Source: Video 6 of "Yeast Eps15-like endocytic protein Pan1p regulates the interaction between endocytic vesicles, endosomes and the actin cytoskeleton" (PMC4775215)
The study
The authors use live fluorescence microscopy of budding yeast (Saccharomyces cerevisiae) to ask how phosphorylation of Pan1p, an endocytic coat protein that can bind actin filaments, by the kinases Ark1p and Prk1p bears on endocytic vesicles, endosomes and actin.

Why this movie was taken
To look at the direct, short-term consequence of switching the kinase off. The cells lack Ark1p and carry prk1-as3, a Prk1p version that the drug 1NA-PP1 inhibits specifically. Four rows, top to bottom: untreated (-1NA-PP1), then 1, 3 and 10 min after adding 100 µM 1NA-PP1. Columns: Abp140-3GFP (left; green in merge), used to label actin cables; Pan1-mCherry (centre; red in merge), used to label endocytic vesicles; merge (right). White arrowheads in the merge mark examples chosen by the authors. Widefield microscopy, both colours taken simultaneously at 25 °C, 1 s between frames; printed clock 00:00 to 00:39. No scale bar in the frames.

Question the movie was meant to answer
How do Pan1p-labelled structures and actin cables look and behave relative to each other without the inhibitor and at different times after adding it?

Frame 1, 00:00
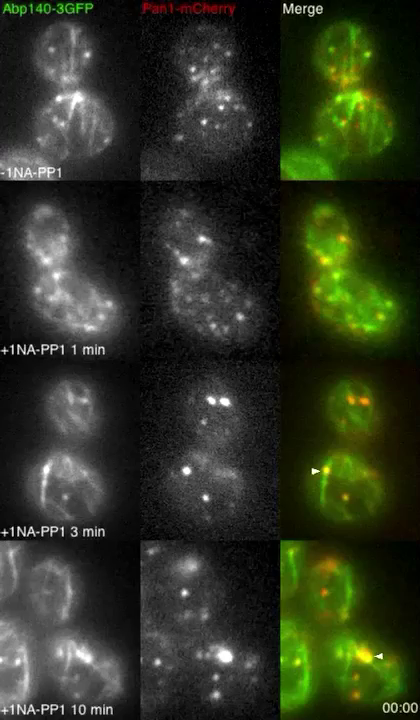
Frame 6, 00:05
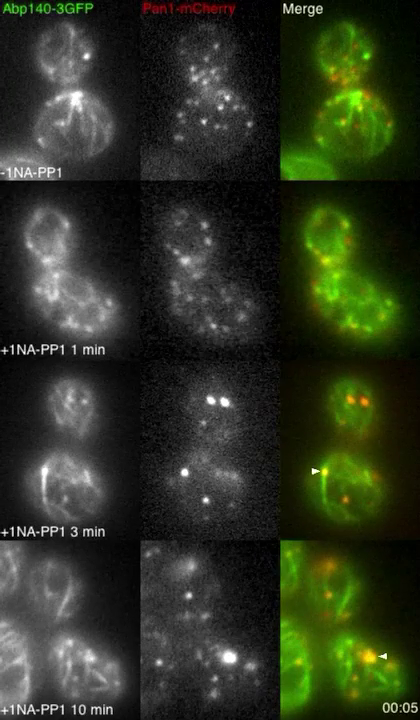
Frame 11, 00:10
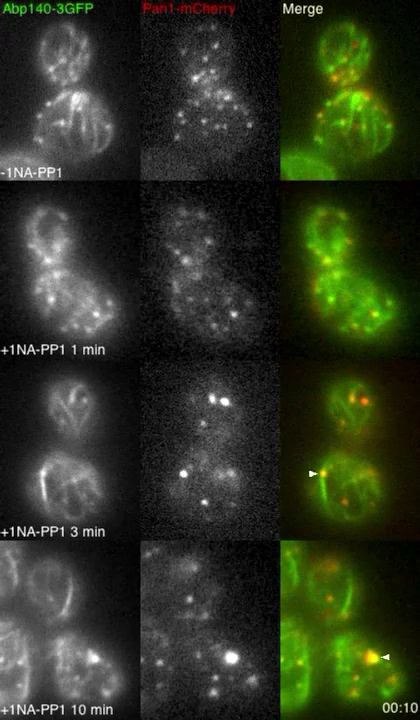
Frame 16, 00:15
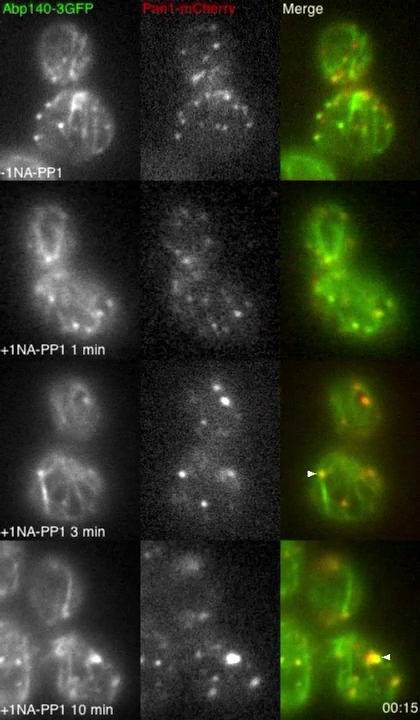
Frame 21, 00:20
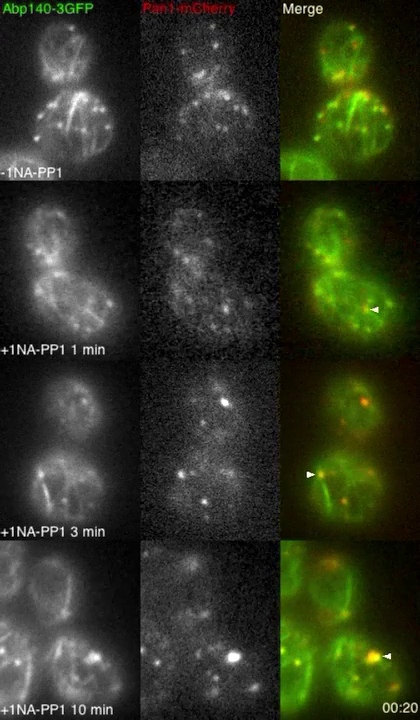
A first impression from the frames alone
A Pan1p spot holds one end of a cable while the cable bows, folds and collapses onto it. Seen: the thick Abp140 bundle ends on the compact Pan1p spot from the first frame. The two shift together at about frames 23-26. At about frames 27-29 the bundle folds into a tight arc still joined to the spot, and by frame 31 only a compact Abp140 patch remains there. Pan1p is known to bind actin filaments and to be a Prk1p substrate. Inference: unphosphorylated coat may act as a load-bearing clamp on a cable end, so the cable buckles between this anchor and something pushing or reeling in its far end. Persistence through such a shape change argues against chance overlap. A cable turning out of the focal plane could look similar.

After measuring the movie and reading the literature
Actin cable curls while attached to Pan1 spot
In one yeast cell with the Prk1 kinase switched off, a thick actin cable kept its link to a Pan1 spot for about 28 seconds while swinging and curling, then faded; the spot moved rather than staying fixed, and flat images cannot say whether it bore any load or where the cable went.

Untested here: whether the Pan1 spot bears load, what bends the cable, and where the cable goes. There is one event in one cell, in two dimensions.

When the kinase Prk1 is inhibited, its substrate Pan1 should stay unphosphorylated and keep its grip on actin. The first reader saw a Pan1 spot holding the end of a cable that folded and collapsed onto it, and proposed a load-bearing clamp.

The persistent link is seen. The arm of cable next to the spot swings from 99° to 27° by frame 27, and its link stays visible through frame 28. The curl is also seen: path-to-chord ratio rises from 1.03 to 1.20 in frames 25-29, with a bow of about 0.4 µm. This makes chance overlap unlikely.

Three details do not hold as written. Early on, actin signal continues about 0.65 µm beyond the spot. The spot is not fixed: it travels about 0.55 µm and back against a second spot. The remaining blob draws closer but stays 0.65-0.8 µm away at frames 30-32, while actin signal at the spot falls.

The cable's fate is open. Deleting it in software drops the local mean to 88, whereas the real region stays at 99-103 and only there loses detail, which suggests a tilt out of focus. But that region was already brightening before the fold, the later gain is mostly on the spot side, and it matches a defocus prediction poorly (correlation 0.36-0.48). Retraction towards the spot, or another cable moving in, fits as well. I therefore lowered my confidence in loss of focus.

Repeats are few. In Video 4, the one other opened movie with both labels, one of two arrowed Pan1-18TA spots sits at a cable end and moves with it in frames 21-26, with slight kinking. The curl and fade was not found again. Bent cables are visible by eye in untreated, wild-type and pan1-18TA cells, so bending alone need not reflect inhibition; I did not count them.

The source paper reports the association and shows this spot in Fig 5A, in a box that cuts off the fold. Its model has unphosphorylated Pan1 fixing vesicles to cables. A later paper finds Pan1 and epsins are needed to bring cables to endocytic sites. I found no report of a Pan1-held cable curling, after a limited search.

Verdict: a single real event, a new example of a known association. Clamp and buckling cannot be judged. Fast 3D imaging of many events, with and without Pan1's actin-binding region, would decide.

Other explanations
1. Load-bearing Pan1 clamp with true buckling, about 12%. For: link kept through frame 28 during a 70° swing; path/chord to 1.20. Against: spot not stationary; cable signal beyond the spot early; link near background by frame 29. Untested: force, pushing or reeling source.

2. Retraction, coiling, severing or disassembly towards the spot, without the spot bearing load, about 15%. For: blob nears the spot (26 to 9-12 px); visible length falls 35 to 27 px; gain lies on the spot side. Against: a removal-only account predicts a region drop that is not seen, though incoming signal could hide it.

3. Chance overlap of spot and cable at different depths, about 5%. For: projection; about 10% of random cell positions fall on this green component; at frames 1, 10, 20 and 28 most other spots counted had weaker arms, but some did not. Against: the link persists and swings with the spot.

4. Drift or bleed-through, about 3%. Against: second spot as reference, small field shifts, cable absent from red.

Overlapping, not scored apart: an actin tail on an endocytic patch instead of a formin cable. PMC8628263 describes tail-like structures on Pan1 in another mutant.

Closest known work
Nearest: PMC4775215 (source, opened). Same: stable binding of unphosphorylated Pan1 structures to cables, with a montage of this very spot. Left as new: only that one such link lasted through a swing of about 70° and a curl, with the spot moving out and back.

PMC8628263 (passages opened). Same: Pan1 and epsin actin-binding regions are needed to recruit cables to endocytic sites; vesicles are thought to stay fixed to cables and move by cable flow. Different: no cable curling on a spot in the passages read.

PMC13716544, PMC2605553, PMC2572843: only abstract openings seen; none mentions a Pan1-held cable end.

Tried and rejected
- My own first preference, that the cable mainly tilted out of focus, was lowered after a check: region signal already rising, one-sided gain, weak match to the defocus prediction.
- First two cable tracings ran into neighbouring cables; only the trimmed trace is used for length and bow.
- Random-position test is weak, since the green outline merges with haze; about 10% overlap by chance per frame.
- Spot width shows no defocus of the spot.
- One ring-inpainting value in a check (drop 100.7) is a failed fill and was discarded.
- Drift and duplicate frames rejected as causes.
- Untreated and 10 min rows and Videos 1, 3, 4, 5 were judged by eye, not traced or scored blind.

